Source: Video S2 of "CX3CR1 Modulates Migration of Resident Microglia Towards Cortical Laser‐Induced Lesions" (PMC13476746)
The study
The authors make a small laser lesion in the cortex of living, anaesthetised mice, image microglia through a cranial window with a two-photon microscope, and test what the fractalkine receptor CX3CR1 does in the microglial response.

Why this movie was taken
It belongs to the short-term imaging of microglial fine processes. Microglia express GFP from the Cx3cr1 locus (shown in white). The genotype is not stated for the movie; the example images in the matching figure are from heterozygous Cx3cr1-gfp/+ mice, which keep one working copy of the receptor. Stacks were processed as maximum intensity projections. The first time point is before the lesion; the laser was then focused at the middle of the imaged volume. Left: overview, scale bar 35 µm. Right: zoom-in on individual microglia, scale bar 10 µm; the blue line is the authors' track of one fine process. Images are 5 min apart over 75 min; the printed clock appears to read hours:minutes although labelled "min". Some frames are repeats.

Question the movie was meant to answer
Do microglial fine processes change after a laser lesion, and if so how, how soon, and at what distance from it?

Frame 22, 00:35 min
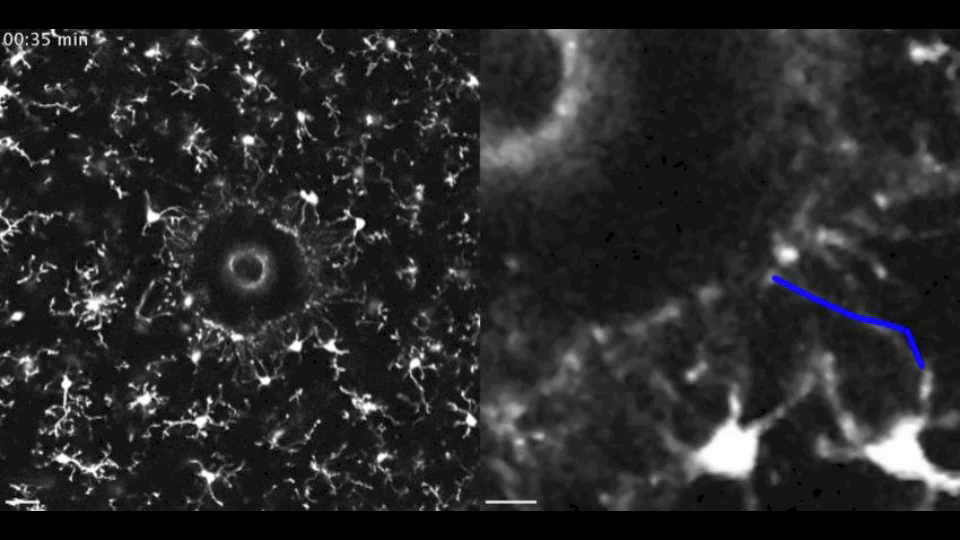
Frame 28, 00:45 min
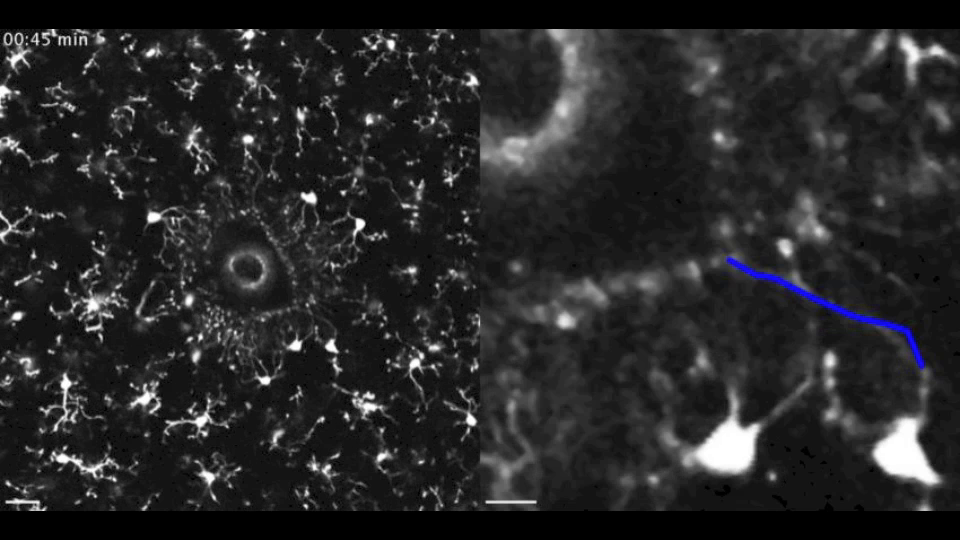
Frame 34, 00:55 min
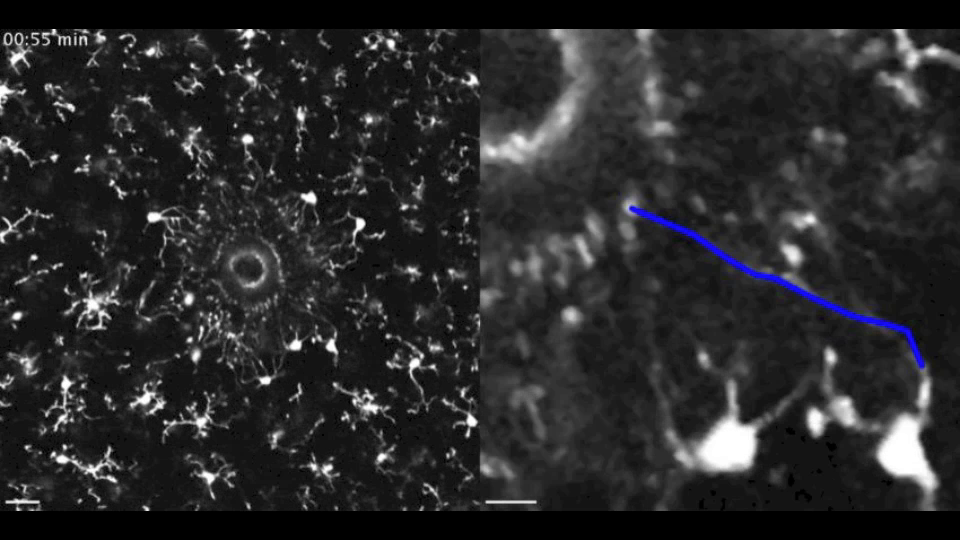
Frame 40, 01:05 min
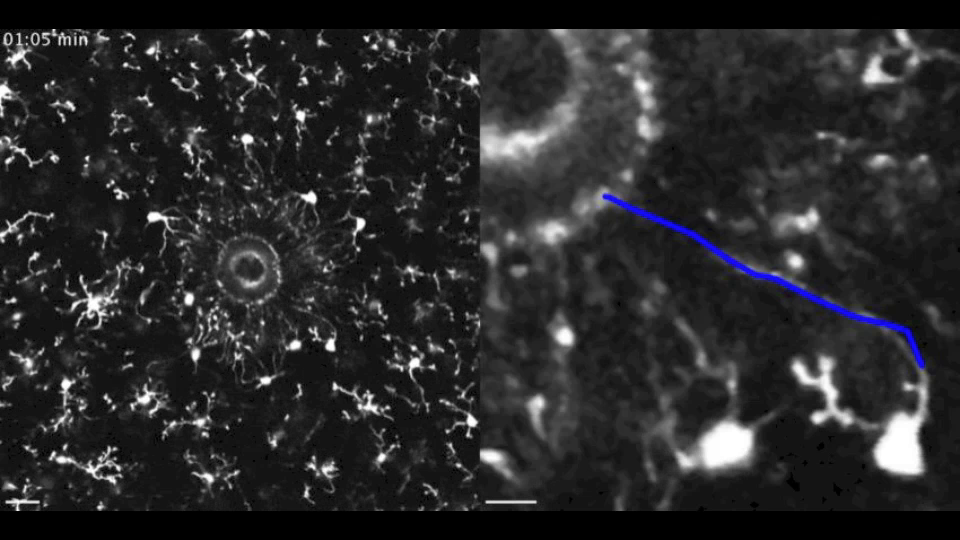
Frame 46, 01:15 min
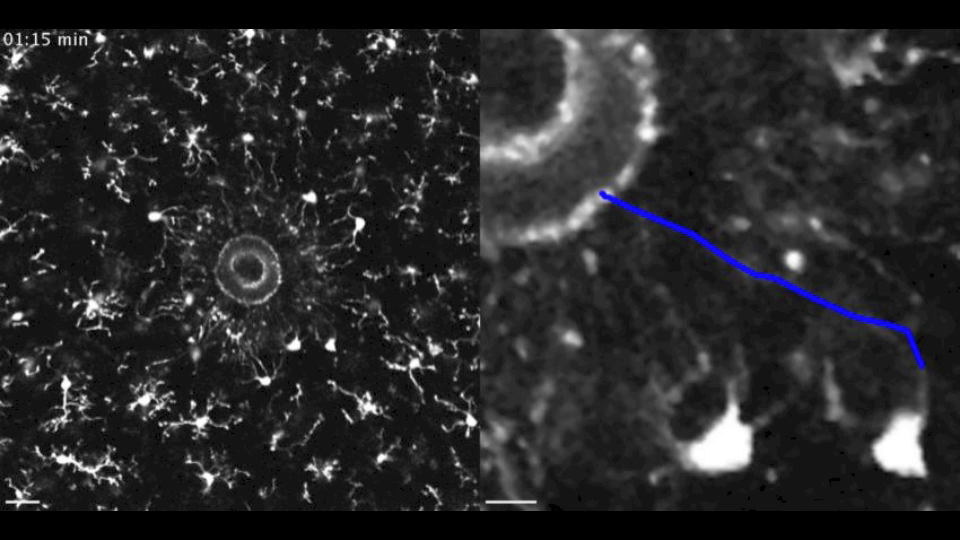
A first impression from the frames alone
Some bulbs park while the front moves on, and one persists about 40 min as a round body. A bright bulb beside the track appears at about 30-35 min and is found again within a few µm at 40, 45, 50, 55, 65, 70 and 75 min, only faintly at 60 min. Meanwhile the leading front advances some 25-30 µm past it. A second small cluster just above it also holds its place from about 40 to 70 min. At 75 min the first bulb is a compact, isolated sphere. Inference: microglial tips seem to split into leaders that reach the core and parked tips that stop midway. Parked tips could be holding debris (phagocytic bulbs), resting at a vessel or synapse, or squeezed out as the ring shrinks. The notes treat bulbs as moving inward together and do not describe this.

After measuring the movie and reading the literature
One microglial tip stops before the wound
As microglial tips closed in on a laser wound in mouse cortex, one swollen spot stayed put for about 40 minutes while the front moved some 36 µm past it, but equally steady spots are at least as common in microglia far from the wound, so this need not be a special response to injury.

The claim that tips park as a special response to injury failed the control I could run, and its cause could not be tested. What survives is narrower: one bulb, in one lesion, stayed while the front moved on.

After a laser burn, microglia extend fine processes whose swollen tips form a ring that shrinks towards the core. One bulb stays about 62-63 µm from the centre from 35 to 75 min. It is found at 9 of 9 time points, strongly at 8, and wanders by about 0.7 µm. In its sector the innermost tips move from about 62 µm at 30 min to 25-26 µm from 60 min, passing it by about 36 µm. It is absent at 5-25 min, which argues against a fixed particle. The image does not drift and the file holds 16 distinct images. The dimming at 60 min coincides with a shrinking neighbouring cell body, probably a focus change, although the other cell changed little.

Is it common? In the zoom, 54 of 79 linked tracks last one time point, and this is the only 40 min track in the wake. Around the lesion, 3 to 16 sites, or 10 to 22 without excluding bright spots, persist in at least 6 of 7 time points, far more than random rotation gives. But the same measure far from the lesion gives 0.16-0.37 persistent sites per blob against 0.08-0.18 near it. Staying still is thus no commoner near the wound. Most near sites were empty at 10-20 min (14 of 16, 10 of 11, 3 of 3), so they did arrive and then settle.

The "lone sphere" needs softening. A stalk is visible by eye at 45-55 min, but measured it is clear only at 50 min, and signal also leads to the cluster above. The bulb is two-lobed at 70 min, and near-saturation helps round it at 75 min. My best explanation is an ordinary branch tip or swelling that arrived with the front and settled. Contact with debris or a vessel, crowding, or a shed fragment are untested.

The paper measures process length, velocity and lesion diameter; the passages, Figures 3, 6, S4 and S6, and captions do not mention parked tips. Its other two movies cannot test them. The nearest paper opened already describes bulbous endings spreading to a laser injury. What is left is the dwell record of one bulb.

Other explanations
1) Tip held on debris, a synapse or a vessel: fits the fixed site and rounding; no cargo hole, dye or label. About 20%, and could be the cause within the main explanation.
2) Detached fragment: fits the lone sphere at 65 and 75 min; against it, the stalk at 50 min and the changing shape. About 10%.
3) Different bulbs visiting one spot: against it, 0.7 µm SD over 8 linked detections; not excluded at 5 min sampling. About 10%.
4) Node or crossing of stable shafts, or a process seen end-on in the projection: supported for the overview sites in general by the equal or higher persistence far away. About 15% for the main bulb.
5) Fixed autofluorescent particle: not seen at 5-25 min. About 3%.
6) Drift or repeated frames: excluded.

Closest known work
Nearest: PMC4424843 (Pozner 2015; opened, passages): after cortical laser injury, bulbous endings of nearby processes thicken and spread to the injury, with tracked velocities. Same tips and assay. What is left: the position record of one bulb that stayed while the front passed.
PMC4553390 (opened, passages): zebrafish bulbous-like protrusions tipped with phagocytic cups at ablated neurons; at the target, not behind a front.
PMC7982483 (review; opened, passages): bulbous tips at active neurons or under ATP, phagocytic cups at process tips.
PMC6513965 (opened, passages): photodamage-directed motility by Sholl and bulk measures.
PMC10929239 (opened, passages): APOE4 processes generally do not converge on an ATP pipette; a genotype-wide delay.
PMC4647842 (opened, passages): lesion isolation as closing area.
PMC4408916 was requested but is not in the open collection.

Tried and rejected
Test that came out against the claim: lesion specificity, where persistent sites per blob are no more common near than far; this withdrew my earlier use of the overview count as support for injury-related parking. The far field includes ramified, fairly stable arbors, so it is not a perfect match. Tests that could not be run: attachment through the blue overlay, depth, cargo or vessel contact, faster sampling, other lesions. A first automatic ring fit in the zoom found the wrong ring (74 µm) and was discarded; the centre was re-located by zoom-to-overview matching. The lower-left palisade does not hold most sites: 5 of 16, 3 of 11 and 1 of 3 by angle with bright spots excluded. Drift, repeats and a pre-existing particle were rejected.

